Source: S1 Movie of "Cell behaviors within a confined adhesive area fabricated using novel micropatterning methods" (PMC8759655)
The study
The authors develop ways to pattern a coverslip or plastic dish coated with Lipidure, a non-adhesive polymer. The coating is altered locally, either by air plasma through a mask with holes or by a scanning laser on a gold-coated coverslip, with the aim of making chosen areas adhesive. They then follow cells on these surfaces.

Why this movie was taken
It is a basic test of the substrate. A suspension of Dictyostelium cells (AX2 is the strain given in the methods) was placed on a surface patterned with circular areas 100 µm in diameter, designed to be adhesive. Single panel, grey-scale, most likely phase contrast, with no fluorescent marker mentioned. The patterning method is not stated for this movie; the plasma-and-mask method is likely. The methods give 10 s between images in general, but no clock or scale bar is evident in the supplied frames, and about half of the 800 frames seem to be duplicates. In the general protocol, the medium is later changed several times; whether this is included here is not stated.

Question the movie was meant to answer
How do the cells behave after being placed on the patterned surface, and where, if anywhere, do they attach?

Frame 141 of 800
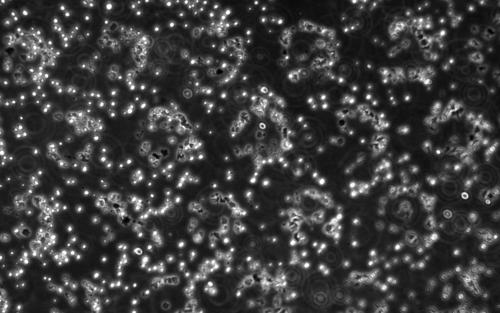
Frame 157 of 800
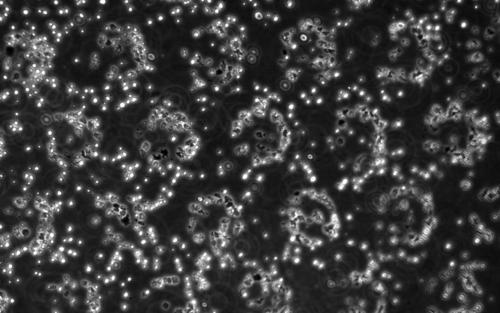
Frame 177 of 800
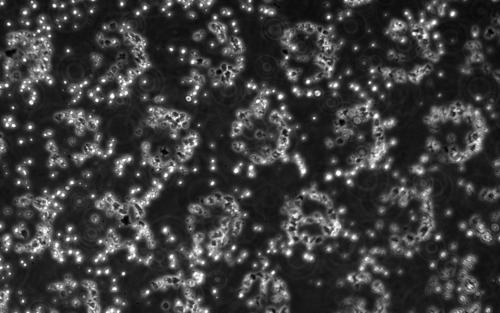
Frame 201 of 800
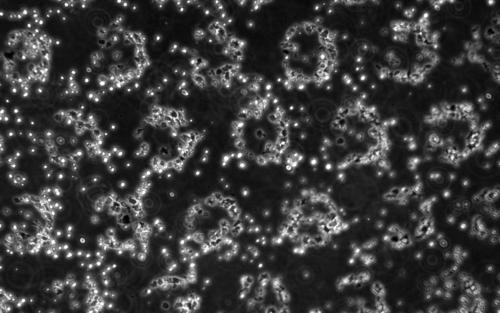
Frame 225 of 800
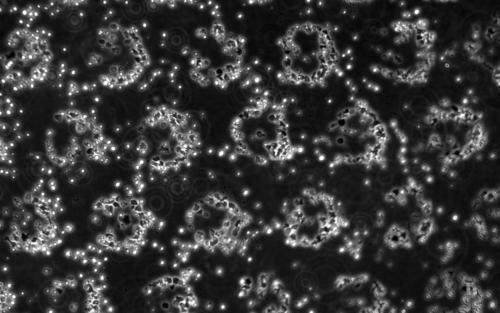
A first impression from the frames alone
Isolated attached amoebae barely move while the crowd around them rearranges. Frames: the very dark cell stays at the same spot, to within a fraction of a cell width, from about 141 to 434, then shifts by only about half a cell. A paler haloed cell to its left also keeps its place from about 183 to 297, in open space where it could have crawled. The surrounding sheet tears and closes meanwhile. Knowledge: attached Dictyostelium cells normally wander. Inference: single cells on fresh adhesive ground may be over-adherent or non-motile, so island remodelling would come mainly from cohesion, pushing and contraction in the group. The notes treat these cells as anchors but do not ask why they fail to migrate. A dead, abnormally large or damaged cell is the main alternative.

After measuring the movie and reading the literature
Some freshly landed amoebae stay in one place
Of five spread amoebae sitting in open parts of the sticky discs, three stayed put over about 54 images and two crawled into the crowd, a share no different from cells inside the crowd, so the movie shows some stationary cells but not that being alone or too sticky holds them.

What could not be tested comes first. This movie has no adhesion, viability or nuclear marker, no clock, no bare-glass control and no companion movie, so the proposed cause, over-adhesion of lone cells, is untested. The one comparison that can be made, lone against crowded, rests on five hand-picked hole cells.

Amoebae settle on sticky discs, spread and fill them. The named dark cell is real: it spreads out of a rounded cell at about frames 109-133, its core varies by about 2 px from 141 to 421 and then shifts by a few pixels. It is the longest track in the movie, 191 images with a net 4.5 px, about 7 um in half an hour if images are 10 s apart. Drift is excluded. But it is not isolated: only 4% of its surroundings was empty. The named pale cell also keeps its place, but it is rounded and not visibly spread, so its stillness says little about crawling. Neither cell fits the description 'isolated, attached and spread'.

I therefore looked for cells that do, in 12 islands over frames 151-259. Five spread cells in open ground could be followed. Three stay: (260,134), (168,152) and (340,140). Two crawl into the crowd: near (400,60) and (263,147). The cell at (168,152) is informative: its outline and projections change throughout while it hardly travels, so it is active. This supports the first reader more than my earlier draft allowed. However, dark cores inside the crowd, followed over the same window, behaved similarly: 44% of 79 moved 5 px or less, although the median was 8.9 px. Three of five against 44% is no detectable difference. The contrast 'lone cells frozen, crowd mobile' is therefore not shown.

Evidence against my reading: three stationary hole cells of five over roughly nine minutes is stiller than the source's mean of 3.9 um/min suggests. Evidence against the proposed reading: two of five crawl, and the source finds patch speed equal to bare glass and wide-ranging tracks. Those data may not cover the settling phase. One tracker result, a 9.8-px drift for (340,140), contradicts the visual record but came at low correlation.

All five figures were opened; none shows stationary cells over time. The nearest opened paper describes strong motility heterogeneity in vegetative cells. What is left as new is a small description, not a mechanism. Natural variation is the best explanation (about 55%, inferred); adhesion is a live rival (25%). IRM on sparse cells from landing would decide.

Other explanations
(a) Strong adhesion of newly landed cells on plasma-opened ground, as proposed (but not confined to lone cells): about 25%. For: 3 of 5 hole cells stay; (168,152) keeps changing its outline and projections without travelling, so it is active rather than inert; fewer adhesions speed Dictyostelium. Against: 2 of 5 hole cells crawled; same stationary share in the crowd; no speed difference on patches in the source; similar speed on four surfaces within 30 min of plating, in chemotactic-competent cells.
(b) Large, multinucleate, damaged or dead cells: about 15%. For: the named cell and (11,50) are unusually large and dark; (260,134) barely changes. Against: the named cell and (168,152) change shape; (340,140) is ordinary in size; deliberately made giant cells keep motility.
(c) Crowding holds the named cell: about 5%; it touches neighbours, but three hole cells stay without that.
(d) Drift or a succession of cells: excluded for the named dark cell.

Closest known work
Nearest: PMC3207821 (opened, passages): high heterogeneity of vegetative Dictyostelium migration within a population, slowing with density and conditioned medium; same kind of variability, on plain glass. What is left as new is only a description: a few named cells stationary for tens of images during settling on patterned Lipidure.
PMC8759655 (source, read): same cells and patches, mean speed equal to bare glass; no stationary subset described.
PMC3916393 (opened, passages): individual speeds similar on four surfaces within 30 min of plating; chemotactic-competent cells, not Lipidure.
PMC10983970 (opened, passages): fewer PaxillinB adhesions, faster cells; adhesions as brakes, by mutation.
PMC7377449 (opened, one passage): vegetative AX2 elongate and move even on PEG-gel.
PMC12824319 (opened, passages): giant AX2 cells remain motile.
PMC8370755 (abstract only): activated RapA increases spreading and adhesion and may slow cells.

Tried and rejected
My first draft said isolation was not supported on the strength of one mover; the 12-island census gave 3 stationary and 2 moving hole cells, so the verdict is now 'cannot tell'.
Same-place patch correlation: the named site was mostly unexceptional. Patch-following over 10 images: crowd median only 0-1 px from frame 261 on, biased by static background; over short times the named cell is not unusual. Radial-template detector and halo detector missed visible controls; a check had one isolated track, with darker cores slower (rank correlation +0.37 to +0.40, uncontrolled). Local-minimum following of the ring cell at (261,139) used a wrong seed (its body is at y about 134) and jumped; the correct seed gives net 0. Patch tracker on (340,141) drifted 9.8 px to a neighbouring position at low correlation (minimum 0.47), against the fixed-site and visual evidence. Crowd displacement in a check may be inflated by tracker hops, which would raise the true stationary share in the crowd. Brownian clock: 1-1.5 um2 per image, roughly compatible with 10 s but superdiffusive; interval not confirmed.

